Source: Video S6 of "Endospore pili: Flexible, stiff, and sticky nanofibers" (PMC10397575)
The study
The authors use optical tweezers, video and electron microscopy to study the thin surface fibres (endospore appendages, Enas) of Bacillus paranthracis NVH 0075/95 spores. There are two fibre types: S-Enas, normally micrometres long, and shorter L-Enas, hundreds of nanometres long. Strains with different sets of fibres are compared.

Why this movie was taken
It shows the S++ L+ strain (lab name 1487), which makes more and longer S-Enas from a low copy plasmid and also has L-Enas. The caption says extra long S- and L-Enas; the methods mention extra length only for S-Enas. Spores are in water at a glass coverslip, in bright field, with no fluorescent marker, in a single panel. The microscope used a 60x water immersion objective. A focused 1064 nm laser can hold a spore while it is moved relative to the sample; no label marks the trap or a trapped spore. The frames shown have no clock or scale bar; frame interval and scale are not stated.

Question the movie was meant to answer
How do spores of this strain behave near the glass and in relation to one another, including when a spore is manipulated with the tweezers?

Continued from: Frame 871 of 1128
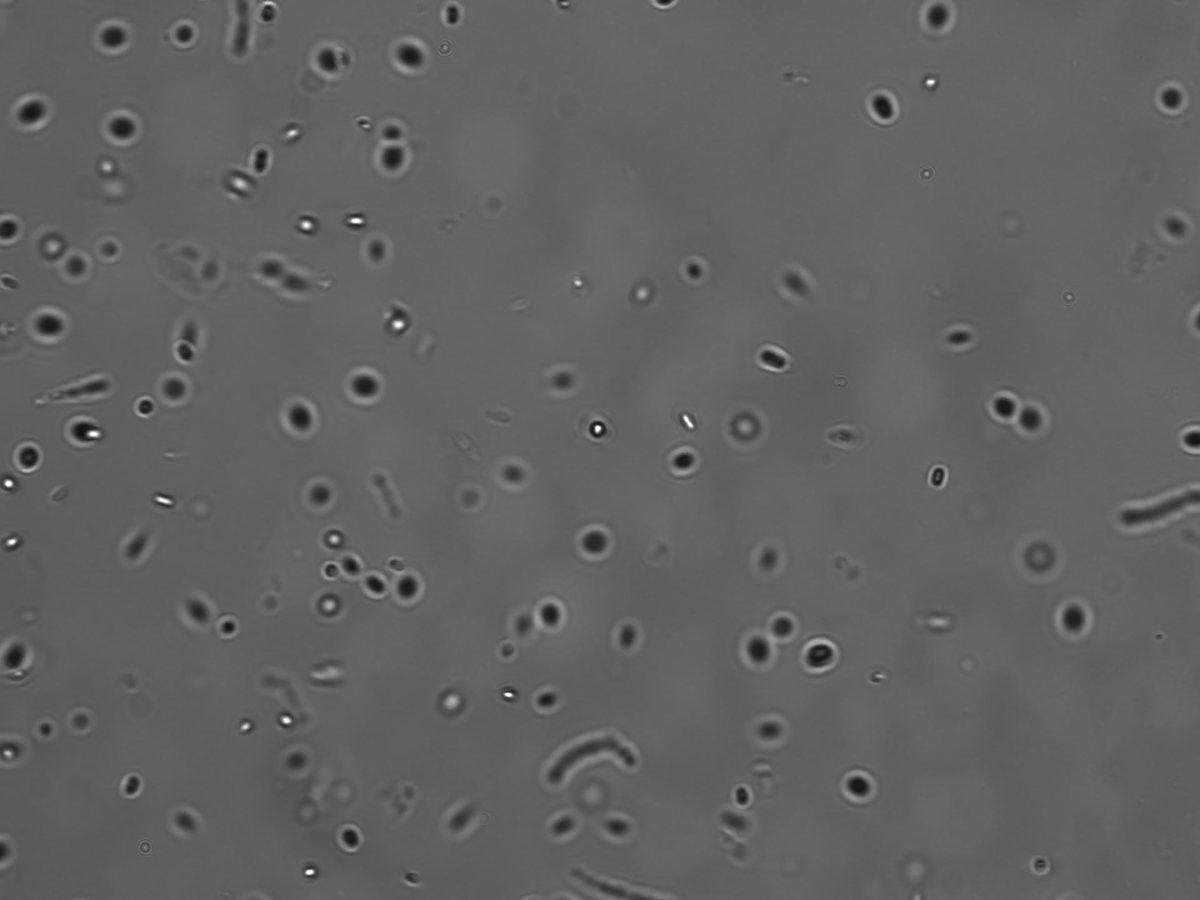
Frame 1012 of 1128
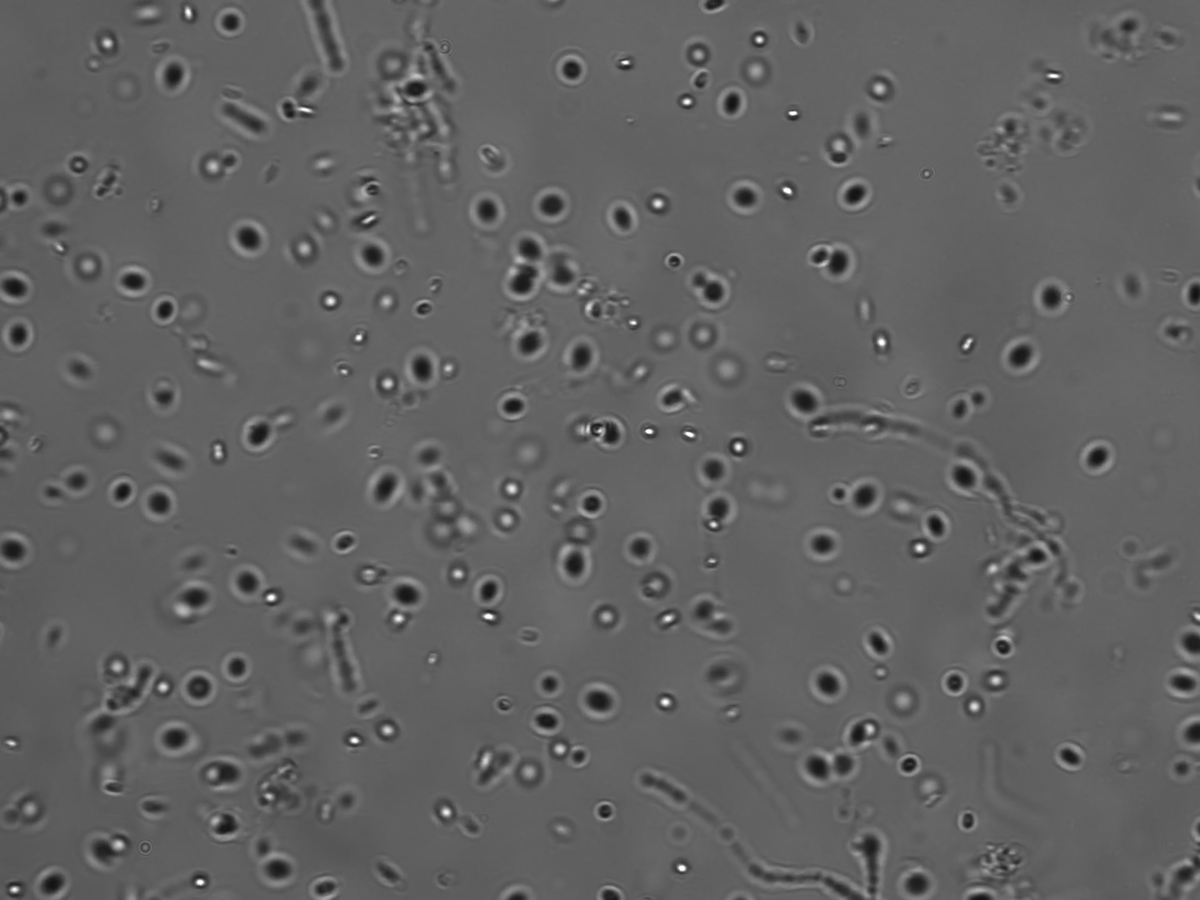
The held spore loses its old companion and gathers a new string during steady drag. Free spores are carried in one direction at nearly constant average speed. The companion stays about four spore lengths downstream until about frame 943. A dark spore sweeps over it while another body collides with the trap, and the companion then leaves at free-spore speed. Either event could have detached it, and the held spore's appearance changes at the collision, so the trapped spore may also have been exchanged.

Several passing bodies next crowd against the trap, some thrown out of focus by the beam. As the crowd is drawn downstream, three of them come to rest by about frame 1005 on almost one line, roughly two, four and six spore lengths from the trap. Two fainter bodies stop farther out, at about nine and eleven to twelve. Spores that meet at the trap can therefore become tethered, probably by S-Enas, and drag then spreads them to the reach of their links.

A long filament, probably a vegetative chain, sweeps across the trap site without stopping, so close passage alone does not ensure capture. Spores beside it, and loose clumps that are probably spore and cell remains, travel with the sample and reveal no Ena links.

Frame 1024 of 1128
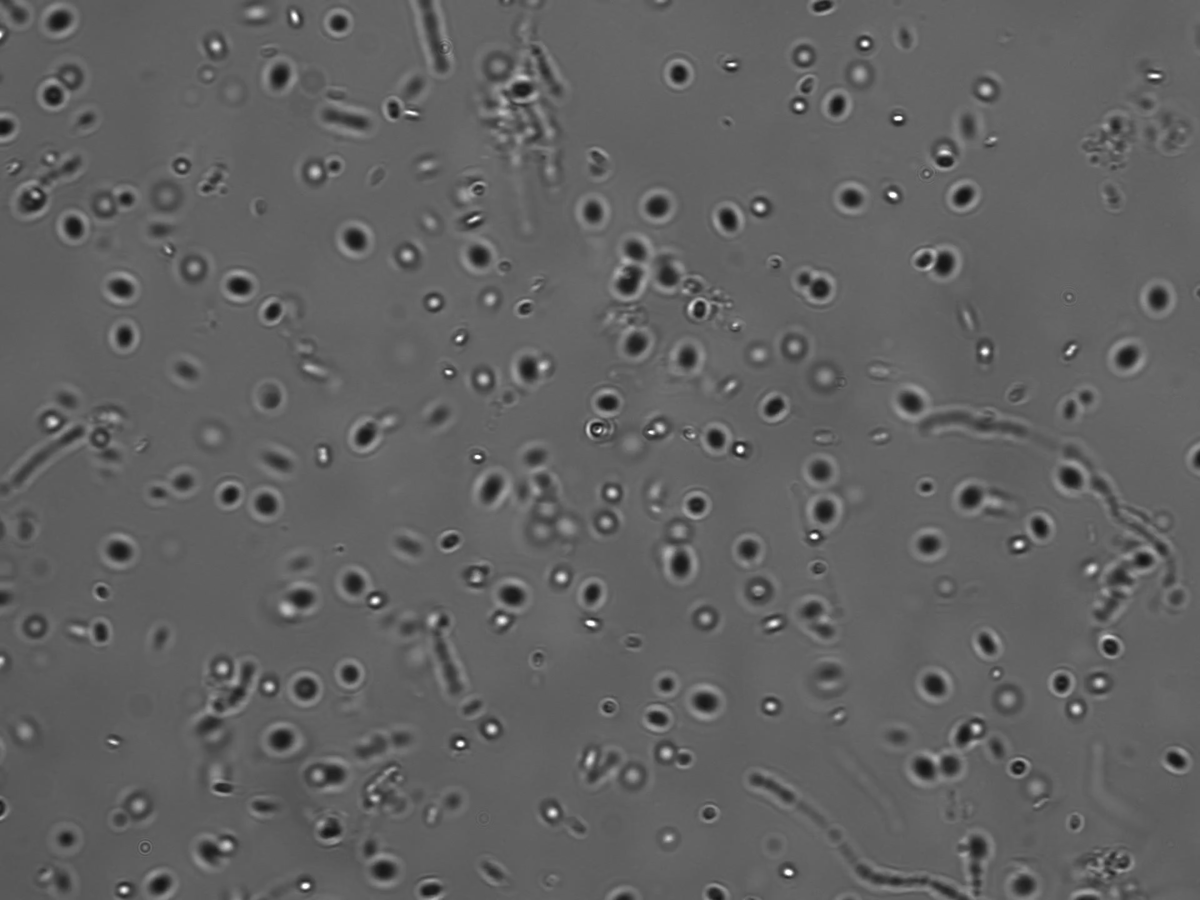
The held spore now tows at least five bodies as a string. Free spores advance steadily by about twice the distance between the trap and the first companion. Three compact bodies, roughly two, four and six spore lengths downstream, barely move, and two fainter ones at about nine and twelve lengths also hold their places. The gaps stay almost constant, as expected if drag has already pulled their tethers taut. Gaps this long exceed what L-Enas alone should span, so S-Enas probably provide the links, whether in series or as separate tethers of different lengths.

The dark spore that had been touching the held one was only passing. It travels at free-spore speed across the first companion and then the second without displacing either, probably at another depth. The second companion ends fainter, perhaps because it tilts or shifts in depth; it still keeps its place, suggesting a link that allows rotation but limits extension.

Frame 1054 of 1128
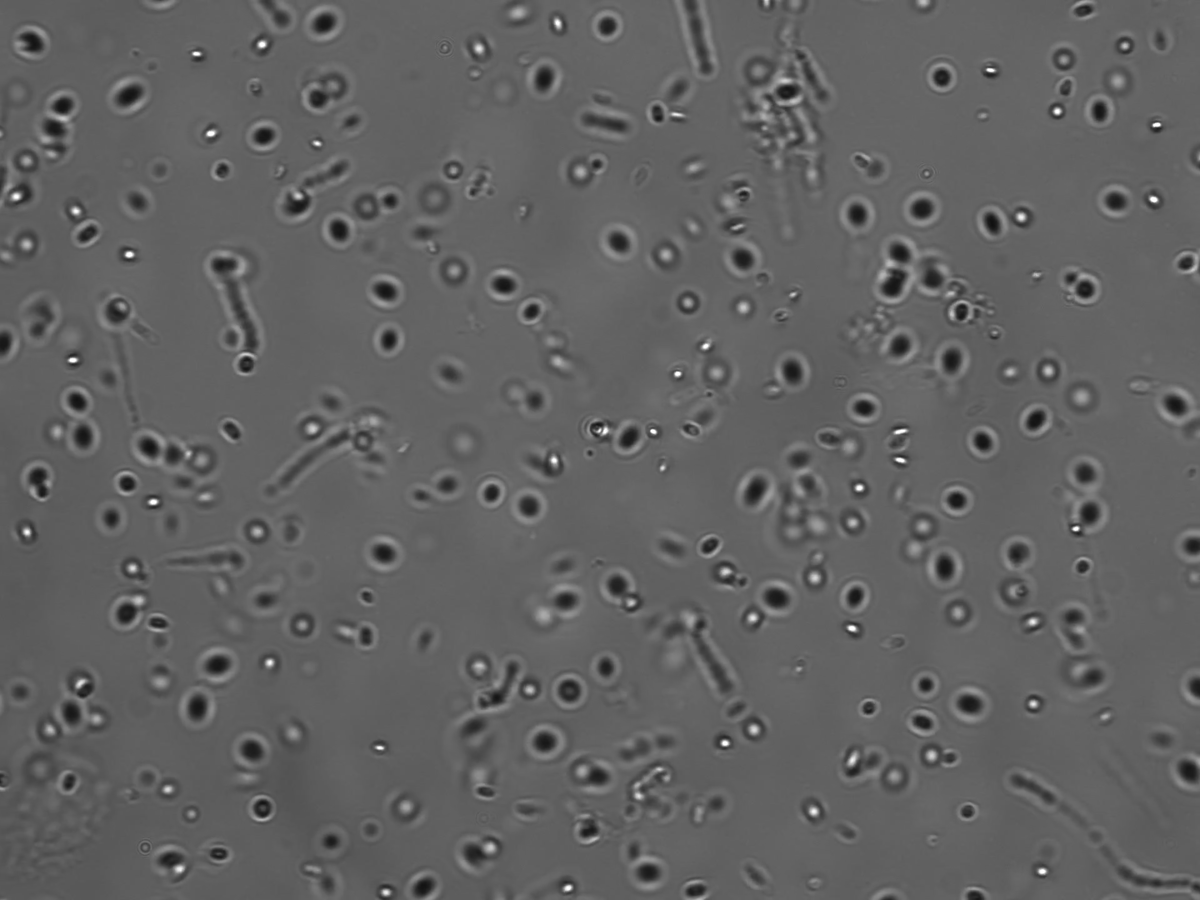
The held spore keeps four members of its string but loses the third, so the string gives way in the middle while bodies on both sides of the gap survive. Free spores travel about five times the gap between the trap and first companion. The two inner bodies stay about two and four spore lengths downstream. The third also holds its place at first, creeps slightly outward, then leaves at nearly free-spore speed at about frame 1037. Another compact body reached the third just before it left, and the two then travel side by side, so a collision or a new Ena contact could have helped drag to pull loose or break an S-Ena contact.

The two distant bodies, at about nine to ten and twelve spore lengths, stay behind, and the departing pair passes them without carrying them off. They cannot therefore have depended on the third body alone; a separate long tether, or a link to an inner companion, is needed. A dark spore passes over the trap site without visibly slowing, so close passage again does not bring capture.

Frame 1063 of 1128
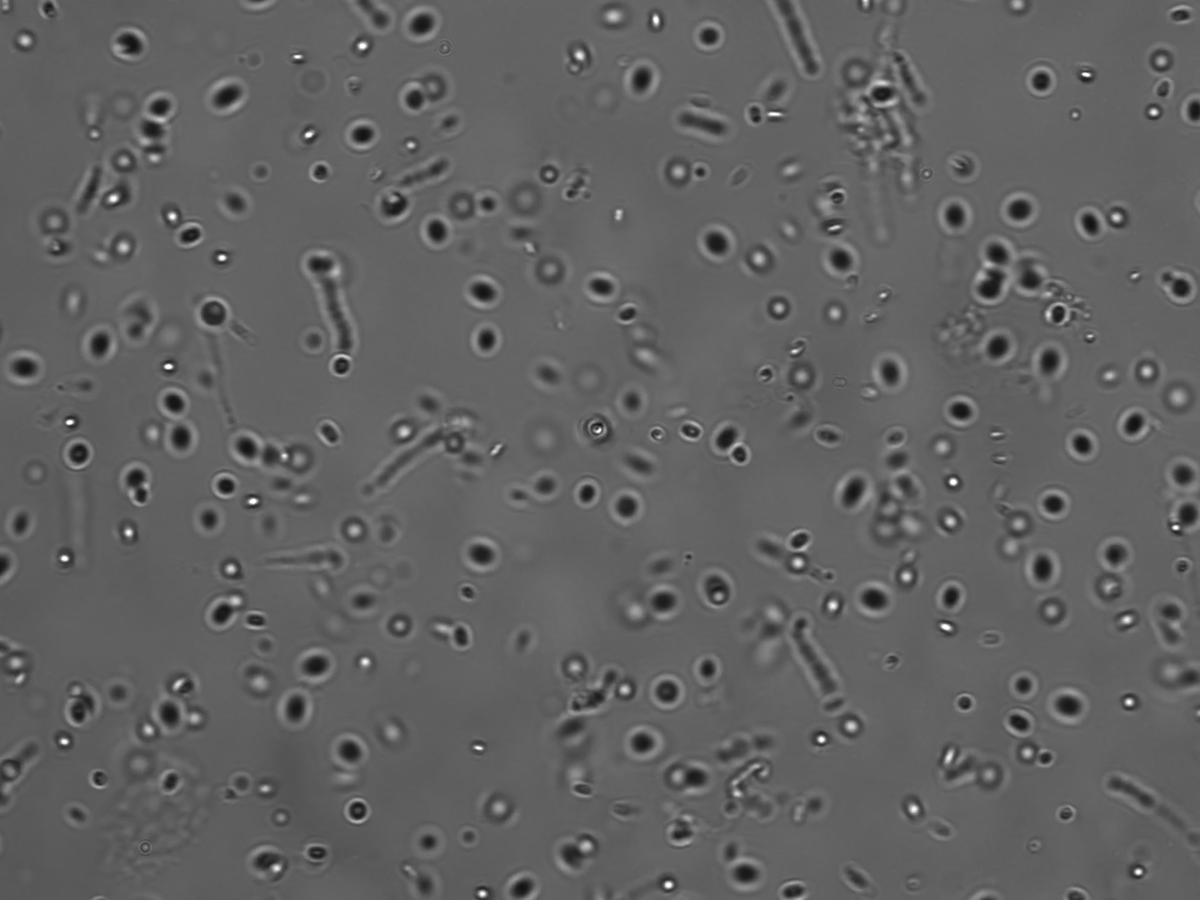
The held spore keeps its two inner companions and the two distant ones, so none of these attachments depended on the third body that left. Free spores move on fairly steadily by a little under twice the gap between the trap and the first companion, while the four stay on the downstream line. The first shifts outward only slightly as a spore passes, and looks less bright and more ringed by the end, probably because it tilted or changed depth, as a flexible link would permit while still limiting its extension.

A dark spore starts between the trap and the first companion, then passes both inner bodies at free-spore speed without dragging either along, probably at another depth. A small dark body travels at its side. Elsewhere, clusters and debris travel together with unchanged spacing, which shared flow alone explains.

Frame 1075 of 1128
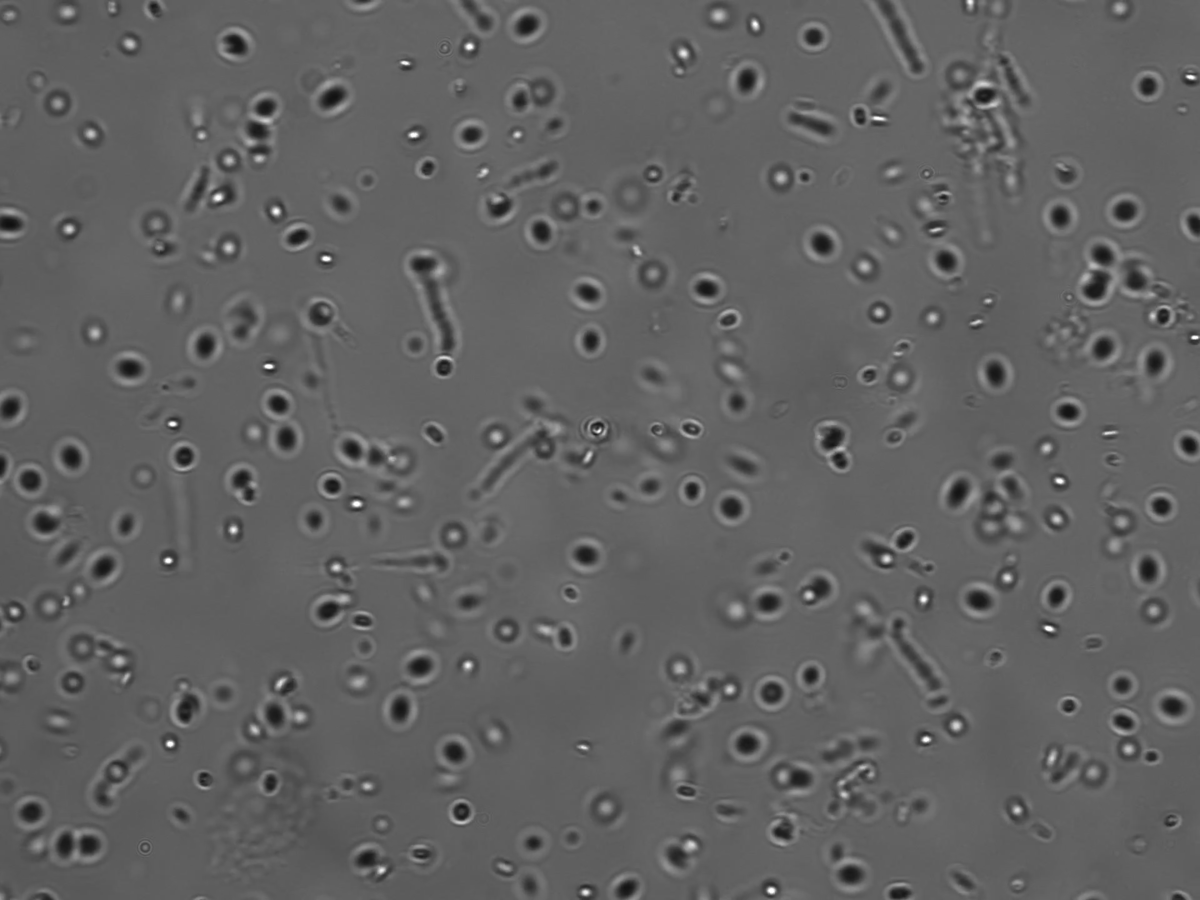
The held spore's string holds at full length through another steady pull. Free spores move by a little under twice the gap between the trap and the first companion. The inner pair stays put, and the two small oval bodies about ten and twelve spore lengths from the trap also barely move, as they have since before the third member was lost. All lie close to one line along the drift, as drag on taut tethers would produce.

The wide gap before the distant pair, about five spore lengths, could be spanned by an extra-long S-Ena or by several linked fibres, but no fibre is visible. A dark spore with a small partner moves at free-spore speed and ends overlapping the nearer distant body without visibly displacing it, so this overlap shows no new attachment.

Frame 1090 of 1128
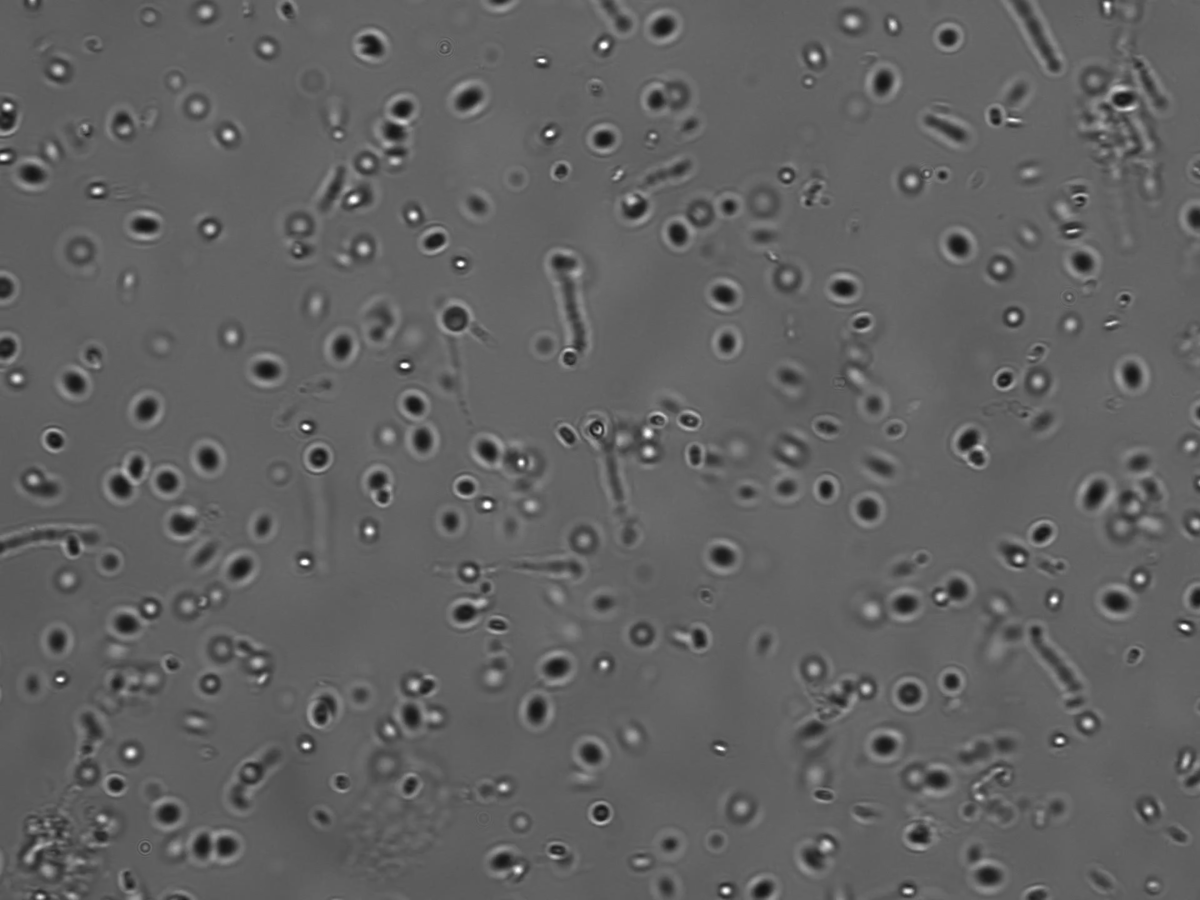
A passing rod, probably a vegetative cell or its remains, has become caught by one end at the trap. It first drifts with the free spores until its leading end reaches the held spore. That end then stays while the rest of the rod swings round, from trailing upstream to pointing across and slightly downstream, as drag would turn a body pivoting on one anchored point. The laser gripping the rod end directly could explain this; so could an Ena contact with the held spore, and the frames cannot separate them.

The two inner companions keep their places, nudged only slightly sideways as the rod arrives, while free spores travel about twice the first companion's gap. The dark spore moves on with its small partner, leaving a body where the nearer distant one lay, and the farther one also stays. This supports long, taut S-Ena links, though none is visible. Another small body near the inner pair may be lagging, but its origin is unclear.

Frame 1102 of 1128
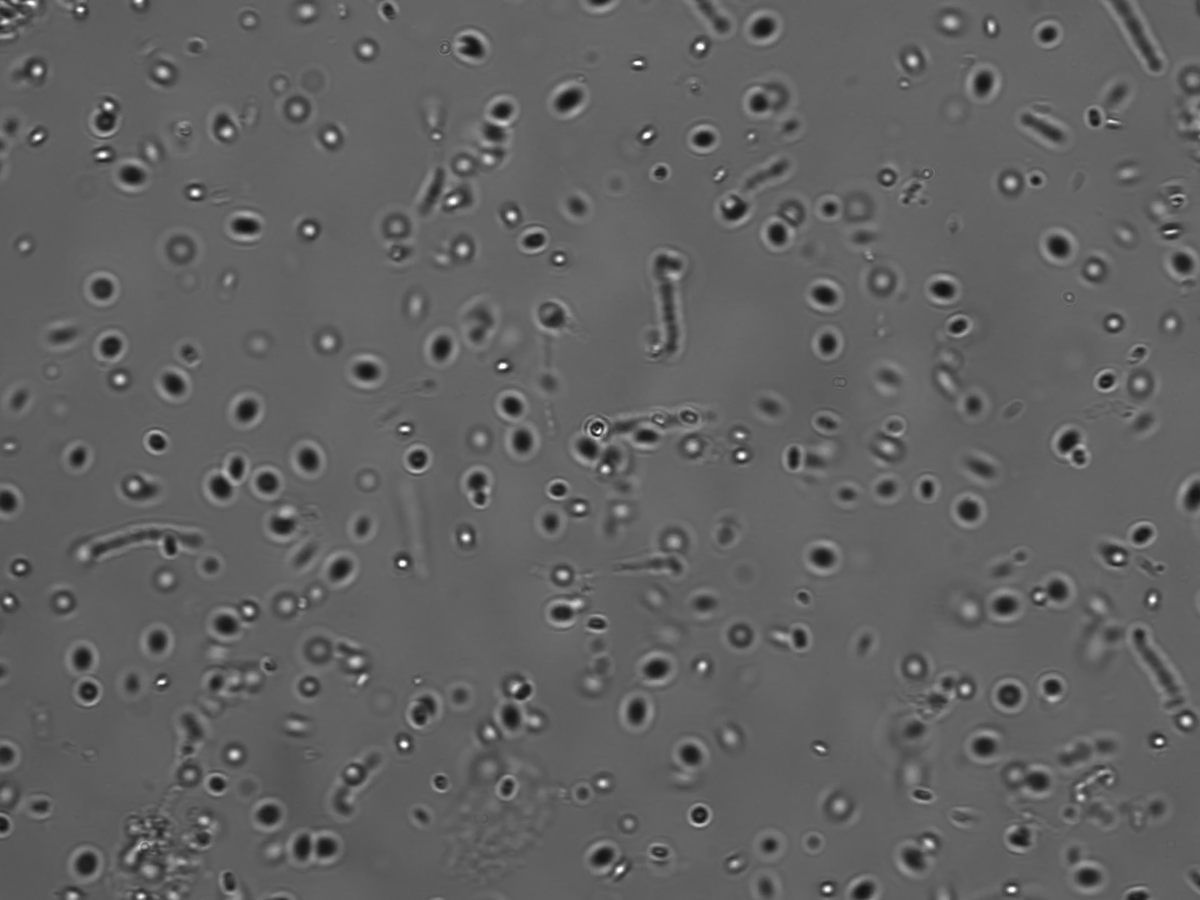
The rod caught at the held spore swings fully into line with the drag, showing that its end was anchored but free to pivot, and then slips off. Free spores cover well over the first companion's gap at fairly steady speed. By about frame 1099 the rod lies along the drift with its end still at the trap; by 1101 that end has just come away and the rod has begun to move downstream. Either the laser or an Ena contact could have held the end, and either may have yielded once the whole rod pulled along its axis.

The rod comes to lie across the two inner companions. They move only slightly, displaced a little toward the rod's side. The two distant bodies also hold their places, so the string outlasts a load that frees the rod.

A small dark spore crosses the held spore, is delayed only briefly, and leaves on the downstream side. Another dark spore has reached the held one at free-spore speed, so capture cannot be claimed.

